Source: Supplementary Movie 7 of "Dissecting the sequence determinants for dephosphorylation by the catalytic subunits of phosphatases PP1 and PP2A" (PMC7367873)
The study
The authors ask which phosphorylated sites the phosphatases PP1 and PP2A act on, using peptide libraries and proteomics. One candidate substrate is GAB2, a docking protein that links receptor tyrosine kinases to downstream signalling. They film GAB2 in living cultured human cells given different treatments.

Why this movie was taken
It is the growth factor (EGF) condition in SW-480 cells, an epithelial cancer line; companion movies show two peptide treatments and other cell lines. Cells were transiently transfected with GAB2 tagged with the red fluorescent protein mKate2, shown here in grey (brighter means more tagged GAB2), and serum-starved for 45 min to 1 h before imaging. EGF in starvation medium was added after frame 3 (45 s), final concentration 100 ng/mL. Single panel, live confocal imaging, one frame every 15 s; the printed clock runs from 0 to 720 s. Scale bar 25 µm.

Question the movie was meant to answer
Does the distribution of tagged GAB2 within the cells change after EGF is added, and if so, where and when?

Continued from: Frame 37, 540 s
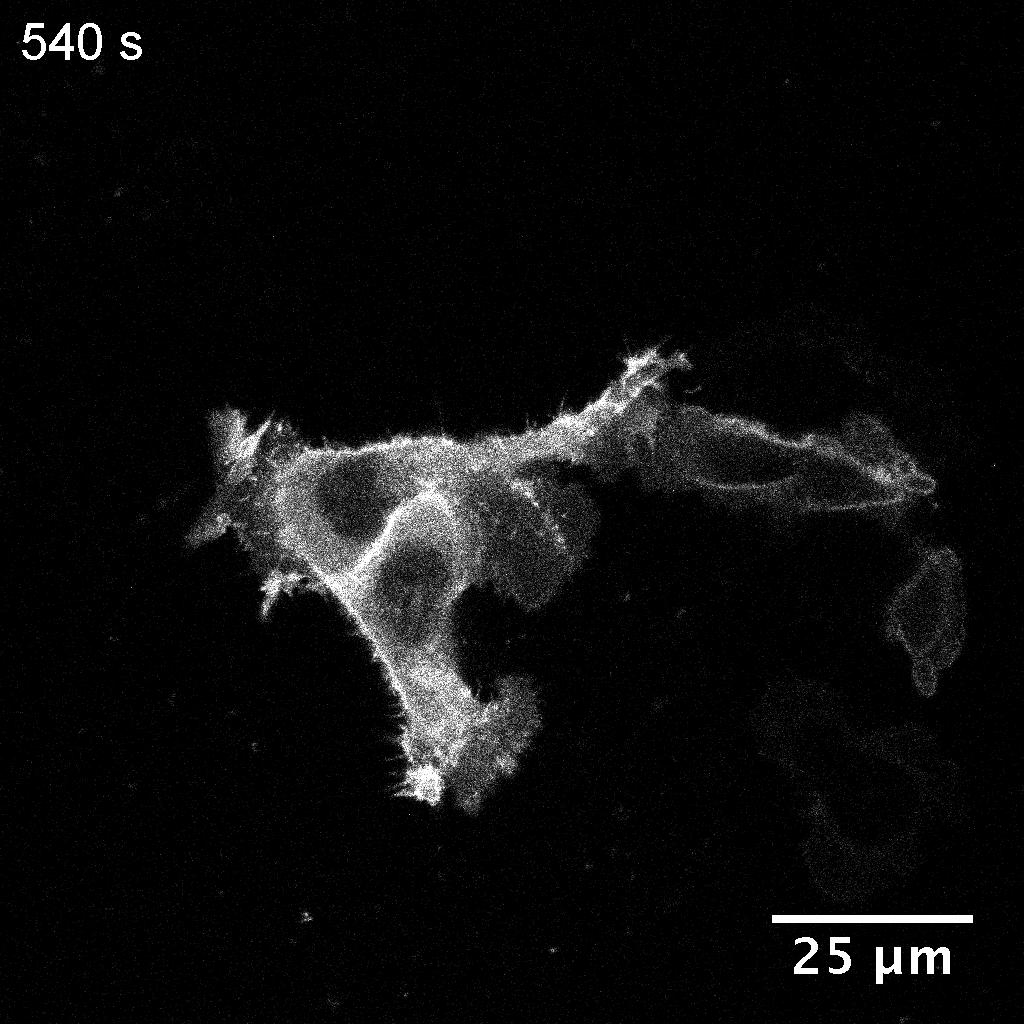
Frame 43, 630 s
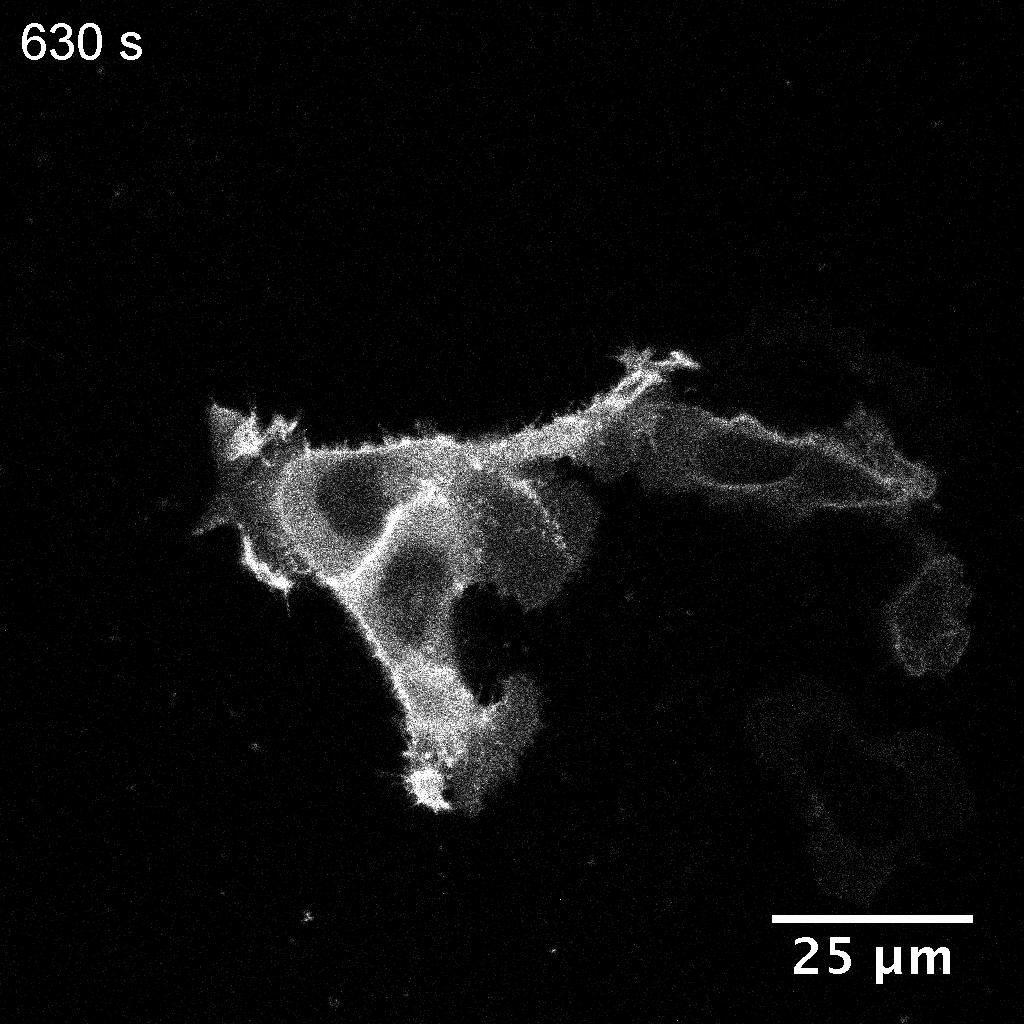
The cells still hold GAB2 at the plasma membrane nearly ten minutes after EGF, while edge activity moves to a new site. The smooth flanks and the contact between the strong expressers stay outlined, and most of their cytosol does not recover. The exception is a band just below the lower cell's nucleus, which keeps brightening and by 630 s is about a quarter brighter than at 450 s. Because the rest of that cell stays dim, local thickening or folding, or GAB2 on vesicles too crowded to resolve, is more likely than general release.

On the broad lamella, the lower lobe's hooked tip gives way to parallel GAB2-rich folds by 585–600 s, then to a continuous curved rim by 615–630 s, as sheet fills much of the gap toward the tongue. Renewed actin-driven spreading with upfolding probably produces this. Meanwhile the tongue thins to a faint point, and the upper lobe becomes a triangular flap before folding again.

The small cell's bud is absorbed into a lobed outline; its short life fits either a bleb or a transient lamella. The elongated neighbour's tip becomes rounder, and the dim neighbour's beaded line stays put.

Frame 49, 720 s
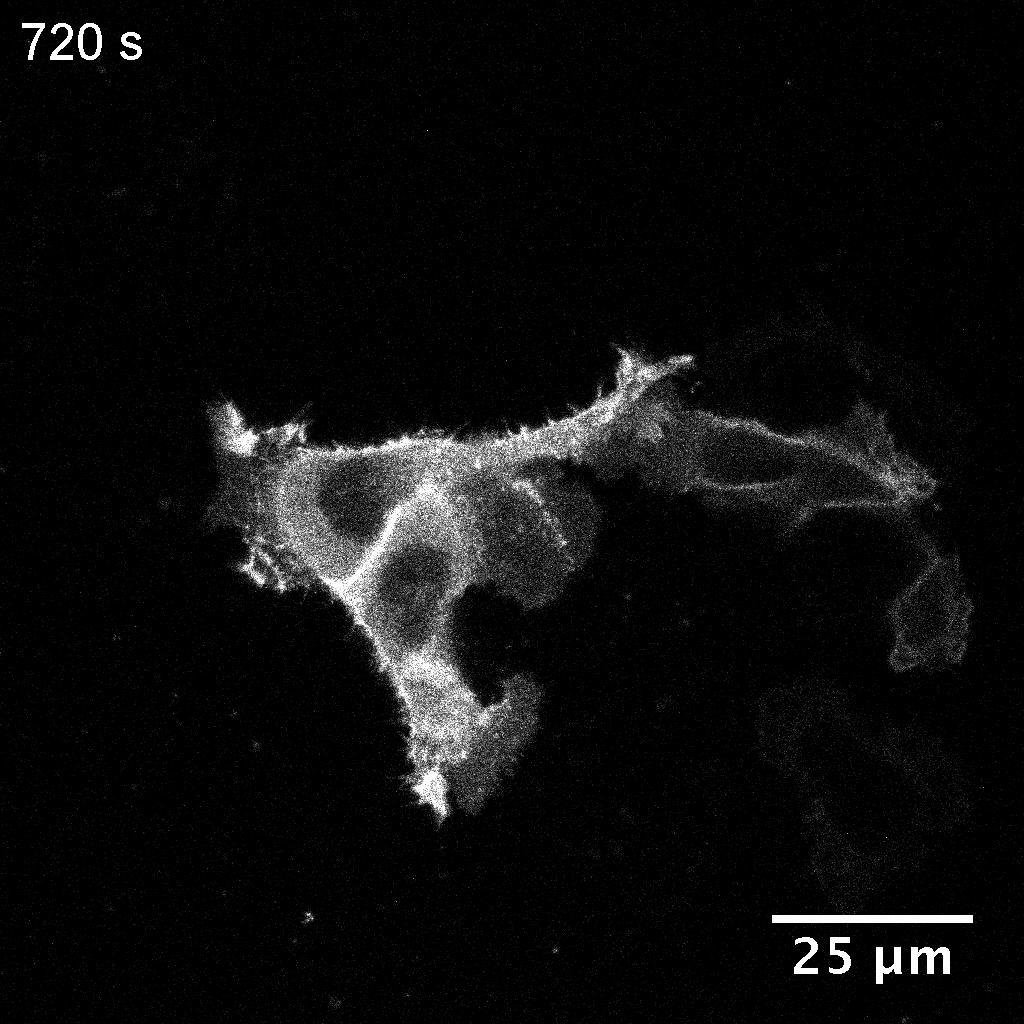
GAB2 remains enriched at the plasma membrane at the end of the recording, more than eleven minutes after EGF, with no general return to the cytosol. The flanks and contact of the strong expressers stay outlined, and most of their cytosol is still about a third dimmer than at the start. Only the band below the lower cell's nucleus has regained its starting brightness. It has clear edges and no counterpart in the upper cell, so it is probably a local fold, thickening or vesicle-rich region.

The edges are still active. On the broad lamella, the lower lobe's curved rim breaks into spikes by 660–690 s and folds into a small looped ruffle by 720 s, while the upper flap narrows into a bright fold and the tongue's faint point withdraws. The lower knob tapers to a tip, and the small cell becomes more angular. Local actin retraction and renewed protrusion probably alternate here, so the spreading at 630 s was brief.

For the experiment's question, GAB2 shifts toward the membrane within about a minute of EGF, nears a plateau about two minutes after EGF and persists. The movie alone cannot say whether dephosphorylation by PP1 or PP2A contributes.

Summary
GAB2 is a docking protein: from other work, active EGF receptors recruit it mainly through GRB2, PIP3 can help retain it, and once phosphorylated it recruits PI3K and SHP2. In the starved SW-480 cells, most tagged GAB2 is cytosolic and largely kept out of nuclei at 0 s, although some edges are already bright. After EGF, added around 30–45 s, the cytosol of the strong expressers dims by 60–75 s and GAB2 outlines their flanks by 90 s. Recruitment nears a plateau by about 150–195 s, when their cytosol has lost about a third of its signal, and persists to 720 s without general return, probably because capture balances release. One band below the lower strong expresser's nucleus brightens again from about 450 s.

The cells also remodel their edges. From 105 s the broad lamella ruffles, and from 195 s to the end its lobes, points and folds come and go. PI3K- and Rac-driven actin assembly probably underlies this, but actin is unlabelled.

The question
Yes: GAB2 shifts from cytosol toward the plasma membrane within about a minute of EGF and stays there. Comparing 0 s with 135 s shows this best, at the smooth flanks and cell–cell contact of the strong expressers, and in the elongated, small separate and large faint cells; 360, 540 and 720 s show persistence. Total signal stays nearly constant, so bleaching does not explain the cytosolic dimming, though ruffles exaggerate enrichment. The baseline is short and no vehicle-treated cells appear here, but SW-480 cells given the peptide PDPm-Nal in a companion movie keep their GAB2 pattern and brightness for 720 s, and EGF-treated HeLa and Caco-2 cells show a similar shift, which supports EGF as the cause. The movie does not test PP1 or PP2A involvement.

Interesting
The contact between the strong expressers becomes sharply outlined by 90–135 s and stays so. EGF may activate receptors there, although two apposed membranes would double the signal, and much of the sharpening comes from the cytosol dimming on either side. I am confident of the outline, less so of the cause. A membrane marker and phospho-EGFR staining would test it.

Dimmer cells empty more completely: the elongated cell's interior and the faint cell's centre lose more than half their signal, the strong expressers about a third. Overexpression may saturate docking sites, or the dim cells may simply be thinner. I am moderately sure of the contrast, but it rests on few cells. Membrane-to-cytosol ratios across many expression levels, or endogenous tagging, would test it.

The flat dim neighbour brightens while thicker cytosol dims, and small spots appear inside it from about 315 s. It may be a thin sheet in which membrane dominates, and the spots may be endosomes or folds. I am confident of both changes, not of their cause; an endosome marker and z-stacks would test them.

Fine spikes along the long arm and the lower cell's outer flank look more numerous at 540–720 s than at 0 s. They could be filopodia or retraction fibres, and early cytosolic brightness may hide them, so my confidence is low to moderate. Imaging actin with a membrane marker would help.

